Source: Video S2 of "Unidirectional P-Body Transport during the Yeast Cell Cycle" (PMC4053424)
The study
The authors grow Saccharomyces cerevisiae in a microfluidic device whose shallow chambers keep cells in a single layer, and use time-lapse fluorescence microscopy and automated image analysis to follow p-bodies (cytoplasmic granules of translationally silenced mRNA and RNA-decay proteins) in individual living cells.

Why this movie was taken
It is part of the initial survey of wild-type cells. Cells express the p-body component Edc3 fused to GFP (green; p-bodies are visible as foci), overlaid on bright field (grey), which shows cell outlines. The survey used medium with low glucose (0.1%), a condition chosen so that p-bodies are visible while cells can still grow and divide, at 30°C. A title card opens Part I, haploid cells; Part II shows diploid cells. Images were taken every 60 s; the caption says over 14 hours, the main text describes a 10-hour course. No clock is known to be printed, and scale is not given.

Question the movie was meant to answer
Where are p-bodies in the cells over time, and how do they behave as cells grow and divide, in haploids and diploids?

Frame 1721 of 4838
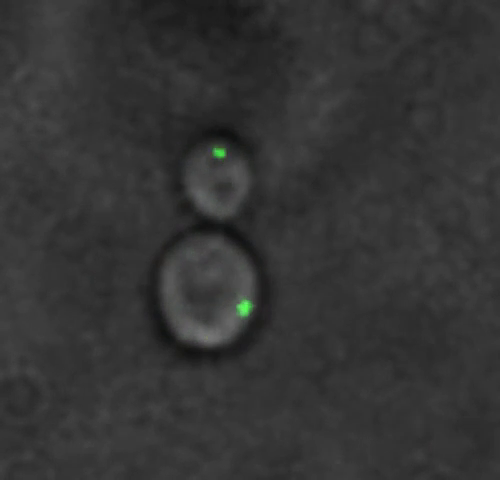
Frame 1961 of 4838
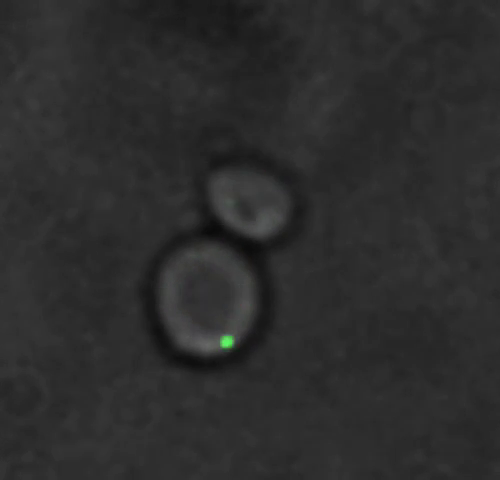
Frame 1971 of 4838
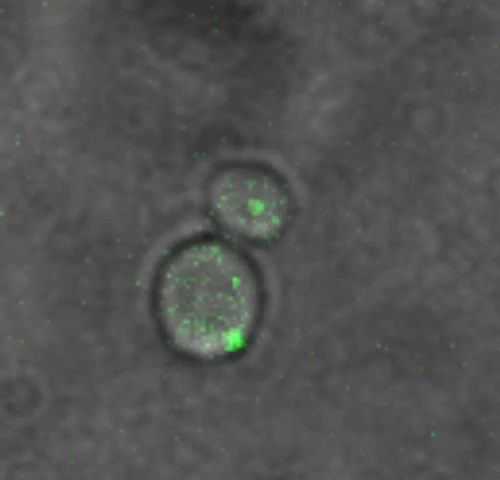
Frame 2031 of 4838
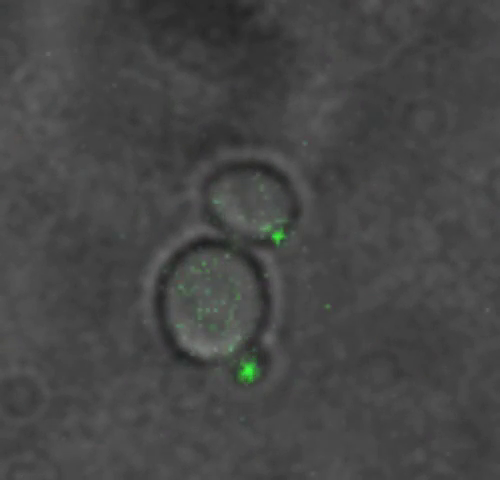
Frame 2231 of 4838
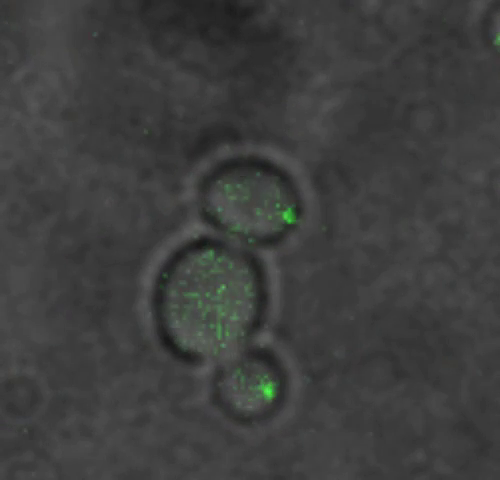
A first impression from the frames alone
The p-body waits at the future bud site before a bud can be seen. The mother's previously wandering focus sits at her far pole at 1961-1971 with no bud visible, and the bud emerges there holding it by 2031. The first daughter's focus is at one edge at 2076 and again at 2214-2231, with an excursion inward between, and her bud emerges at that edge by about 2305-2352. Haploids (975) and the second daughter (before 2899) give compatible cases. Because the mother's site is far from the old neck, lingering at the previous division site is a poor explanation. Early polarity cables or a cortical mRNP anchor could capture the granule (inference). Counterexamples exist (3871-3934, 4699-4825), so waiting is not obligatory.

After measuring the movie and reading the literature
P-body often parks where the bud will grow
In three of six yeast buddings tracked here a wandering p-body clearly settled at one spot on the cell edge before a bud appeared there, which is already a main result of the source paper.

Budding yeast choose a spot on their surface, build polarity there, and push out a bud. The first reader proposed that a p-body often sits at that spot before the bud can be seen. I tracked six wild-type buddings, a chosen set. Three show it clearly: the original diploid mother, her first daughter, and the right-hand diploid cell budding at 3943. In their last six samples the focus was a median 8-13 px from the later neck, against 40-55 px earlier, and 1% or fewer of earlier windows at random cortical sites were as close. The other three do not support it equally. The second daughter is loose and does not slow, the haploid cell is weak (12.5% of windows as close), and the bottom cell at 4744 is against, its focus slowing on the wrong side of the cell and joining the bud only later. A seventh budding had no clear focus.

The first daughter is the most persuasive: her focus roams until 2188, then stays at her outer edge from 2206 until a bud protrudes there at about 2305-2323. In the mother the wait before a visible bud may be only a few samples, since a faint dark cap is doubtful from 1972. Her focus had also lingered in the same quadrant long before. Two details of the reader's account change: the visit at 2076 was roaming, and the case at 3871-3934 supports the claim for the right-hand cell.

What holds the p-body cannot be tested here, since there is no polarity or actin marker. In Video S3 neither the one she3 nor the one she2 deletion cell tracked shows a clear wait. The she2 cell nevertheless slows before budding, far from the site, so slowing alone is not evidence of capture. The myo4 cells could not be scored.

The finding is not new. The source paper states it in its abstract and gives it a Results section, 'P-body Hovers near the Bud Site Prior to Bud Emergence', and Figure 5. With tracks every 10 s, hovering begins on average 0.55 h before budding and lasts 0.83 h in 11 wild-type cells, and it is lost in myo4 and she2 mutants. The aligned tracks and mutants the reader asked for are thus already published; co-imaging with polarity markers was not found in the passages read. Cdc42-GTP is known to reach the distal pole of diploid daughters in G1, which makes an early polarity cue plausible, but the link to p-bodies is inference. The observation is a sound rediscovery with essentially no novelty.

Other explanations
1. Chance dwelling of a wandering granule at the cortex. For: dwelling at non-budding sites occurs (bottom cell; mother at 1675-1747), and the haploid and second daughter are near what chance gives (0.125, 0.035). Against: 0.002-0.010 in the three clear cells. As the whole explanation 0.08.
2. The bud is already there but unseen, so this is ordinary transport into a small bud. For: doubtful dark cap from about 1972 in the mother. Against: the first daughter's hold lasts about 100 movie frames with a smooth outline. As the whole explanation 0.1.
3. Lingering at the old division site. Against: the mother's site is at the opposite pole from her first daughter. 0.03.
4. Focus change or registration jumps (1972, 2026). Against: the focus is at the site by 1963, and the daughter's hold spans no such jump. 0.02.
5. The p-body marks or chooses the site. Untested; buddings with no focus (about 2800) or a focus elsewhere (4744) argue that it is not required.

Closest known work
PMC4053424 (opened; source paper): same organism, marker, low glucose and phenomenon, with the aligned tracks and myo4/she2 mutants the reader asked for. Left as new: only that individual diploid cells of this survey movie show it too, with one miss. PMC3577668 (opened in passages): in diploid daughters Cdc42-GTP moves to the distal pole in the next G1, a candidate early cue; the find term for p-bodies returned no passage on them. PMC12749197 (not opened, abstract only): CLB2 mRNA to the bud by She2/She3; a single mRNA, not p-bodies.

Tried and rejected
Duplicate-frame test to fix the acquisition interval: none at 9-frame sampling. The 2076 dwell: rejected. Counterexample 3871-3934: rejected for the right-hand cell. Haploid case at 896: called compatible by eye, but weak once measured (0.125 of null windows as close). Slowing as a sign of capture: not specific (bottom cell and she2 cell slow away from the bud site). The she3 cell looked bud-facing in still frames; measured, its last 12 samples are no clear wait (91 v 111 px; 0.19 of null windows as close). myo4 cells not tracked.

